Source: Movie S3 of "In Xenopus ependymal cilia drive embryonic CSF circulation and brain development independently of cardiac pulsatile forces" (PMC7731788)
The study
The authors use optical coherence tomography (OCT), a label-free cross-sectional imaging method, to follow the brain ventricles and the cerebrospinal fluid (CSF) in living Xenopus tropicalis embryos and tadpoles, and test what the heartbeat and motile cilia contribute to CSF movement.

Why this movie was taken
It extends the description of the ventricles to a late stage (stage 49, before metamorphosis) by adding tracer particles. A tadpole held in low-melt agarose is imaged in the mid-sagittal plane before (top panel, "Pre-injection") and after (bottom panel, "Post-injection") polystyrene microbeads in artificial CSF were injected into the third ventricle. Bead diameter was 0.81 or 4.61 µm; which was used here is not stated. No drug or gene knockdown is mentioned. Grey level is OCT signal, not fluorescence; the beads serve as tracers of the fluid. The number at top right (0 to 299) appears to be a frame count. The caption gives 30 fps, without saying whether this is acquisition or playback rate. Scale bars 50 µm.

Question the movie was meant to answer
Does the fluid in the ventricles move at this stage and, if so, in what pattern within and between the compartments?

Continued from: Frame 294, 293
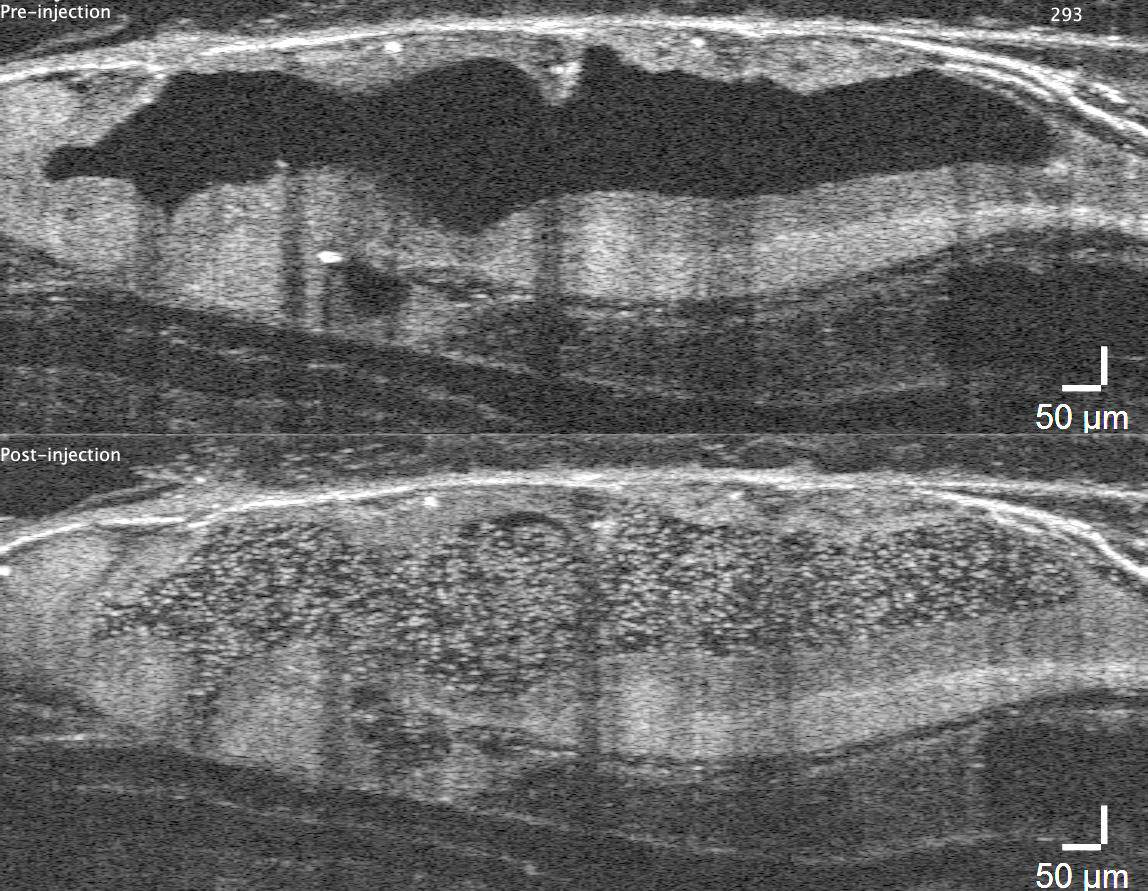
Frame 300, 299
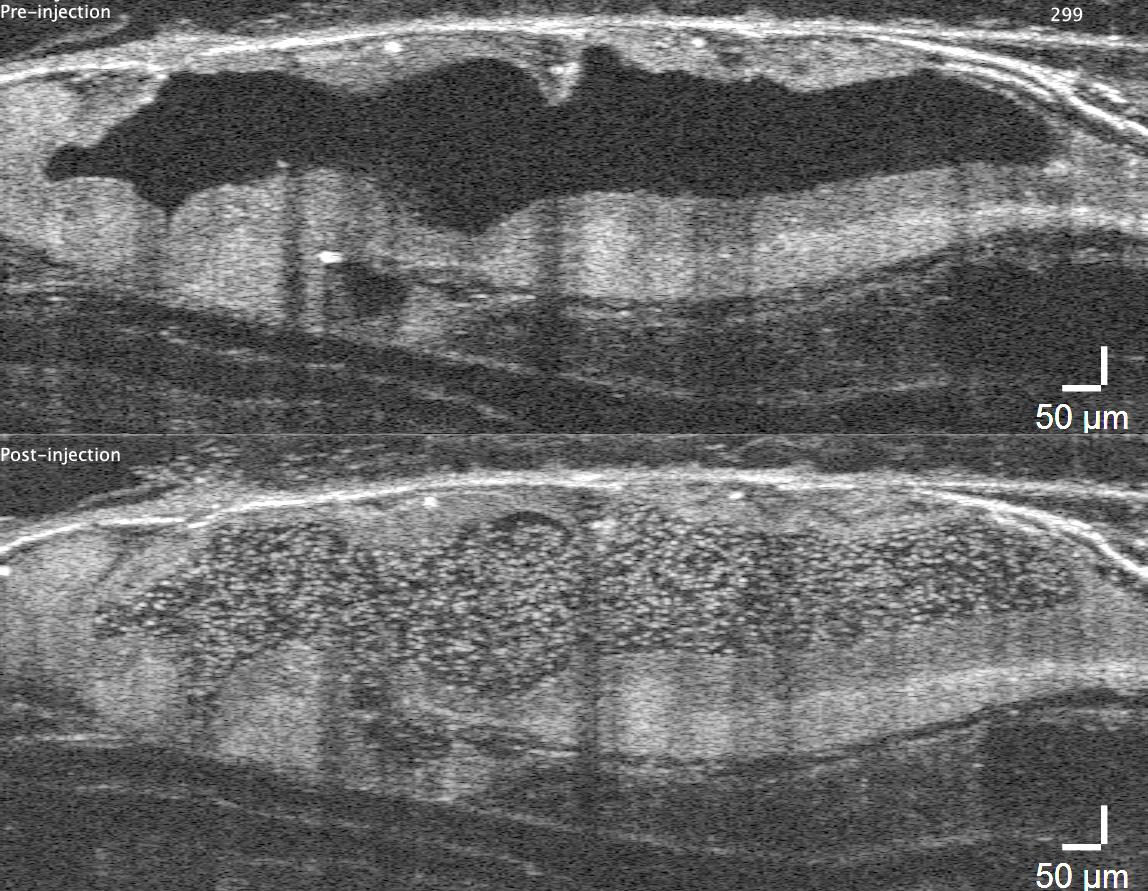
The CSF circulation ends the recording as it began: each stream keeps its direction, and its mean speed has not fallen. At clock 299 the arcs along the rear of the midbrain ventricle follow its loop, headward above and tailward below. The loose rings behind the fold lie in the bend of the hindbrain roof jet. So persistent a pattern, fastest near opposing walls, fits continuously beating, regionally polarised cilia.

A much smaller rhythm accompanies it. In both recordings the skin and parts of the brain shift by about 0.1 µm or less every 19-21 frames, and the beads share a matching lengthwise rocking of only about 2% of their typical speed. At 30 fps this would be about 1.5 Hz, which could be heartbeat; breathing movements or vibration could do the same.

The dark columns through beads and floor keep their places, with only slight flicker, so they are mainly shadows of fixed roof structures. Passing blood cells may cause the flicker. The crescent under the midbrain roof remains bead-poor.

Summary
The tadpole's brain encloses connected ventricles filled with CSF, which scatters little light until beads reveal it. From clock 0 to 299 the beads move in steady, organised streams while the walls hold to within about a micrometre. In the third ventricle, fluid climbs the front wall, runs tailward under the roof and sinks in mid-chamber, where it meets fluid coming headward from the midbrain. In the midbrain ventricle it runs headward above and tailward along the floor. In the hindbrain ventricle a large loop runs headward under the roof and tailward along the floor, with a small opposite eddy just behind the fold.

Directions and mean speeds hold in every interval: about 3 µm per frame along the midbrain floor, 4-5 along the hindbrain floor and 10 or more under the hindbrain roof. Curved rows and sparse patches (17-33, 147, 258-272, 289-293) are parcels shaped and carried by these streams. A crescent under the midbrain roof stays bead-poor beside nearly still fluid.

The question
The movie answers it: CSF moves, in separate circulations joined by two-way streams. Through the passage between third and midbrain ventricles, beads go headward above and tailward below; between midbrain and hindbrain, headward at mid-height and tailward along the floor. Steady bead density therefore reflects balanced exchange.

Injection does not cause the flow. Before it, native particles go tailward along the midbrain floor (89-97) and hindbrain floor (113-126, 220-235), and headward under the roofs of the third (190-218) and hindbrain (206-211, 261-265) ventricles; one then turns down (266-274). The same five-part pattern is known from younger Xenopus tadpoles (PMC6470164).

This movie shows no cilia and tests no drive, but companion recordings do. At stage 49, bead patterns decorrelate over five frames before vanadate, which blocks ciliary motors, but stay nearly unchanged five minutes after it. At stage 46, the streams continue after cardiac ablation. Cilia are thus the likeliest main drive. The only rhythm found here, every 19-21 frames, rocks the beads by about 2% of their typical speed; whether it is heartbeat is unproven.

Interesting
1. The crescent under the midbrain roof stays bead-poor from 0 to 299, and beads beneath it creep at about 0.3 µm per frame. I am confident of both, less so of the cause. A poorly stirred pocket fits best, since this region has the slowest flow in younger tadpoles, but settling or trapped bead-free fluid could add to it. A similar crescent in a companion stage 49 recording is absent after vanadate injection, which argues against a permanent structure excluding beads, though that injection itself may have mixed the fluid. Neutrally buoyant dye and tadpoles imaged upside down would separate these.

2. A cavity beneath the midbrain floor is dark before injection and holds slowly turning beads afterwards, at about 0.7 µm per frame. It is probably the infundibular recess, carrying CSF toward the hypothalamus and pituitary; oil injected into Xenopus ventricles reaches the infundibulum (PMC3350447). My confidence is moderate. Volumetric OCT of its opening and labelled vessels would tell.

3. Neighbouring currents meet at fixed, nearly still points, where a bead-poor spot (17-25) and a cluster (62-72) lingered before being carried off. I am confident of the pauses, and guess that such points help keep regional CSF distinct while still letting it exchange. Dye released in one ventricle, with cilia slowed or intact, would test this.

